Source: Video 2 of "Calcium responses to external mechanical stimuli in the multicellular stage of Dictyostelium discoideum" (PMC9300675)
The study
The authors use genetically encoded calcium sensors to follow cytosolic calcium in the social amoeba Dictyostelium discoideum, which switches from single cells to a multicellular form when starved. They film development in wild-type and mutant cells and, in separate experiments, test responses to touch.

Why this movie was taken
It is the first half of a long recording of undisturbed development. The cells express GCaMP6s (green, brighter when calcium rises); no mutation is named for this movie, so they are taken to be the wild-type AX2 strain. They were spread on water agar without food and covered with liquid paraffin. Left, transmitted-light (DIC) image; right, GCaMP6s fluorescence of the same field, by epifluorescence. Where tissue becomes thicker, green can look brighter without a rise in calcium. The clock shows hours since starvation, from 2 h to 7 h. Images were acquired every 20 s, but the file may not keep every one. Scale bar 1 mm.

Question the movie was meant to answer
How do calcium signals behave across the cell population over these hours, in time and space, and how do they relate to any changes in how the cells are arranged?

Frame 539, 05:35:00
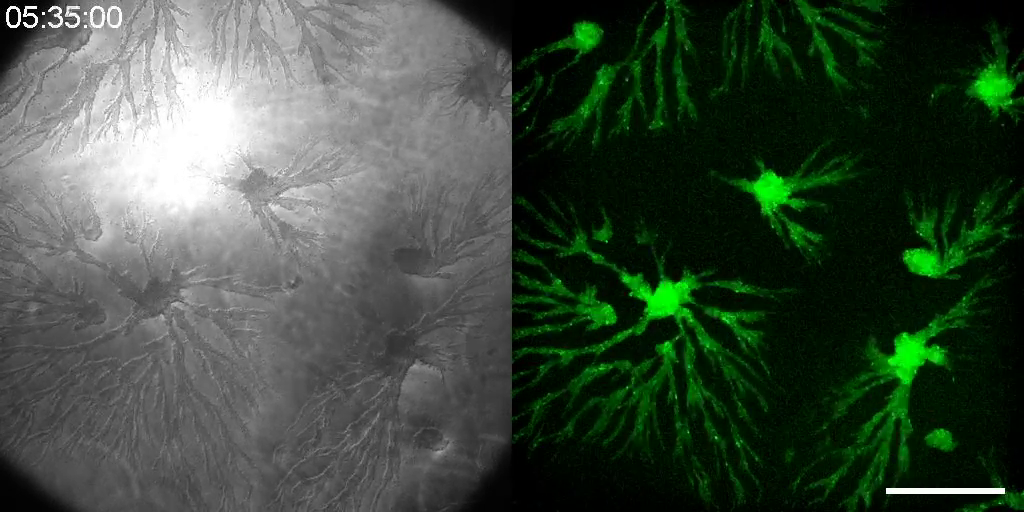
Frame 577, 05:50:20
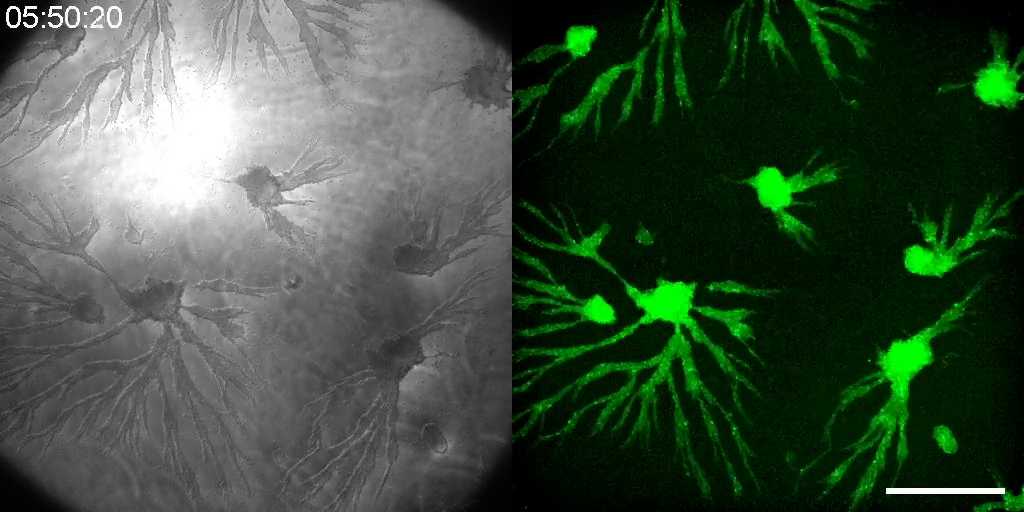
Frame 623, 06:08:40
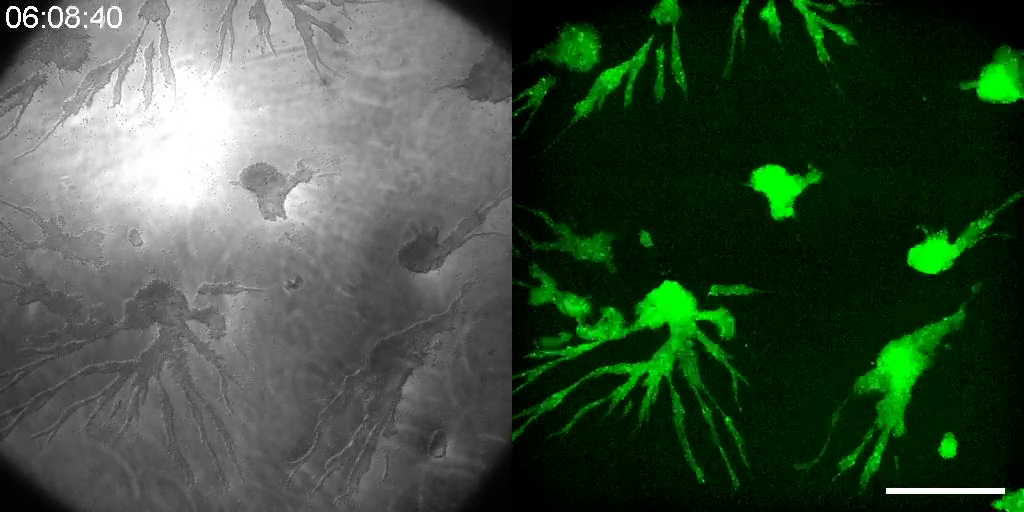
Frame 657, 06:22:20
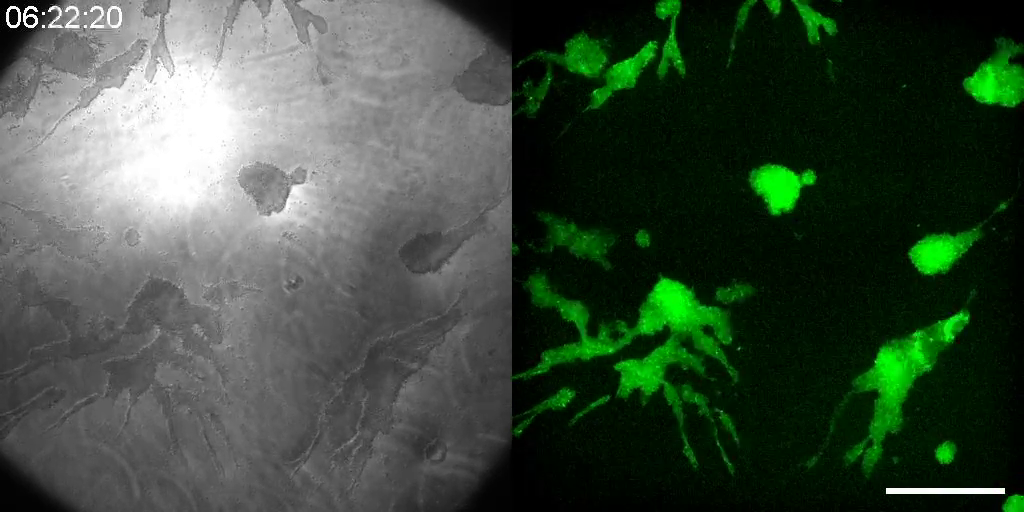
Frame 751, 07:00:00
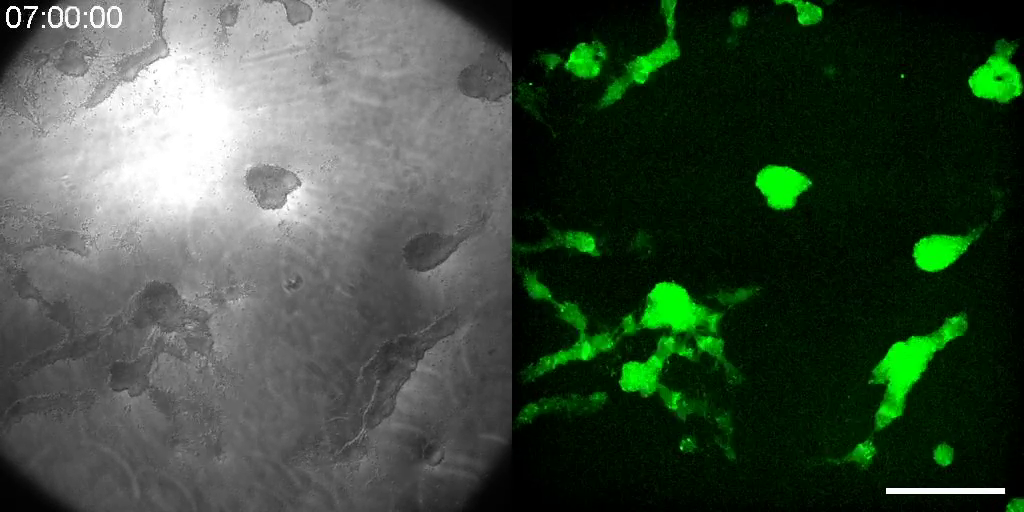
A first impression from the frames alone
Several aggregates loosen and spread after compacting, starting while calcium waves still run, then recondense. Seen: groups compact at 5:50 widen, dim and lose sharp streams from about 5:56. The left clump breaks up, the upper-left mound becomes a pale disc, and by 6:25-6:43 the left-of-centre network is a broad blurred sheet. Transmitted light also shows broad, flattened patches there, so the change is not only a fluorescence effect. The mound above the middle changes far less. Waves were still followed at 6:00-6:08 (notes), so loss of signal did not clearly come first. Established: counting factor lowers adhesion and breaks streams in this species. Inference: an adhesion switch, competing pacemakers, oxygen shortage under paraffin or light stress could drive a reversible dispersal. The background does not explain why cells gather, relax and gather again, or why only some groups do so.

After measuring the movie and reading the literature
Some amoeba clumps loosen, then gather again
In one film of starving social amoebae, parts of four of seven cell clumps spread into flat patches before gathering again, and calcium waves almost stopped for a few minutes in five of the seven, though not always in the clumps that spread.

This rests on one field of seven groups, with no second wild-type recording, so the cause is untested. Starved Dictyostelium cells stream into mounds. The first reader saw several compact groups spread from about 5:56 and later gather again.

Four of seven did spread, one only in its head. The upper-left mound grew 56% and returned; the left clump broke into ragged patches; the upper-right mound grew 24% later; the head of the big left aggregate widened about 36% and had not returned by 7:00. Places that became green also darkened in transmitted light, to 0.75-0.87, while empty places stayed near 1. Three groups did not spread to any extent: lower-right rose 5%, the right mound only shrank, and the comparison mound re-expanded 4%. The stage did not drift and debris stayed sharp, but agar texture and the edge of the non-spreading right mound softened near 6.4 h. A focus or surface change may add to the blur, though it cannot by itself darken new ground.

Loosening began while waves were strong, so loss of waves did not start it. Later, at 6.5-6.7 h, waves fell to 0.19-0.40 of their earlier size in five of seven groups, into the range of wave-free iplA- mounds, and then recovered. In the upper-right and lower-right groups the dip was no deeper, or barely deeper, than earlier dips. The lull does not follow the spreading: three of four groups that spread had it, and two of three that did not. I had first written that all groups fell quiet together; that was too wide.

The leading account, inferred, is loosening during the passage from loose to tight mound. The paper defines these stages by periods of 2.95 and 4.60 min, but here the period moved only from about 3.6 to 4.2 min. Stress under oil or light is almost as likely: unlike groups fell quiet within about 12 min, and submerged cells need extra oxygen to tighten. The iplA- field shows no dispersal, although one mound mildly widened and contracted. Movies 5 and 8 appear to be crops of this recording, and Movie 3 its continuation, with rounding by about 8:40.

The paper says waves run continuously through the mound stage and mentions neither event; its Fig. 1g begins inside the lull. Nine searches found no wild-type relax-and-recompact cycle. The nearest paper opened, PMC6345914, gives the same stages in cAMP. Repeats with less light, without oil and in z-stacks would decide.

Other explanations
(a) Oil, oxygen or light stress (about 35%). For: five groups fall quiet within about 12 min whether or not they spread, which fits a shared outside cause; submerged cells stall as loose aggregates without extra oxygen; covered vegetative cells run outward from low oxygen. Against: recovery without intervention and normal slugs later; no dispersal in the iplA- field; a check concerns single cells, not mounds. Oxygen and light dose not measured. (b) Counting-factor stream breakup (about 15%). For: streams fragment, as in a check. Against: it does not explain the upper-left mound flattening and rounding again. (c) Focus, stage or display artefact as the whole cause (about 7%). For: agar texture and the right mound's edge softened near 6.4 h. Against: transmitted-light darkening matches new green; ragged breakup is visible; no drift. It may exaggerate the blur. (d) Competing pacemakers (small): wave directions not measured.

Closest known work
Nearest: PMC6345914 (opened, passages): same lab line and stages, cAMP periods 5.62, 2.47 and 4.70 min, loose mounds tightening through matrix and contacts, oscillations lost at slug formation. What is left as new: a temporary spreading of already compact wild-type groups and a short wave lull before the tight mound, in one field. PMC9300675 (source, opened): same recording, neither reported. PMC6478855 (opened, passages): oscillations in mounds and slugs; keywords gave no dispersal or pause. PMC6592521 (opened, passages): streams break and clump through counting factor in tert mutants; not a relax-and-recompact cycle. PMC3515798 (opened, passages): loose-to-tight step needs oxygen under water; an arrest. PMC8378850 (opened, passages): outward movement of covered cells in low oxygen; vegetative cells. PMC4404348 (opened, passages): tgrC1 mutants arrest as loose aggregates.

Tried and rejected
My earlier statement that all seven groups fall quiet: rejected, 5 of 7 with a band-limited test and a wave-free floor. A shared switch that both loosens tissue and stops waves: not supported, 3 of 4 against 2 of 3. Loss of waves as the trigger: rejected by timing. Division by a late background from Movie 3: rejected, mounds remain there. Total green as cell number: rejected, it depends on calcium, thickness, lamp and inflow. Widening in iplA- as the same event: not accepted; the upper-right mound grew from 2278 to 3073 px while green rose 194 to 298, though its top-left mound did widen and then contract (1103, 1957, 1460 px; total 145, 276, 231), a mild partial likeness. Movie 8 percentiles include moving edges, so used only as support.

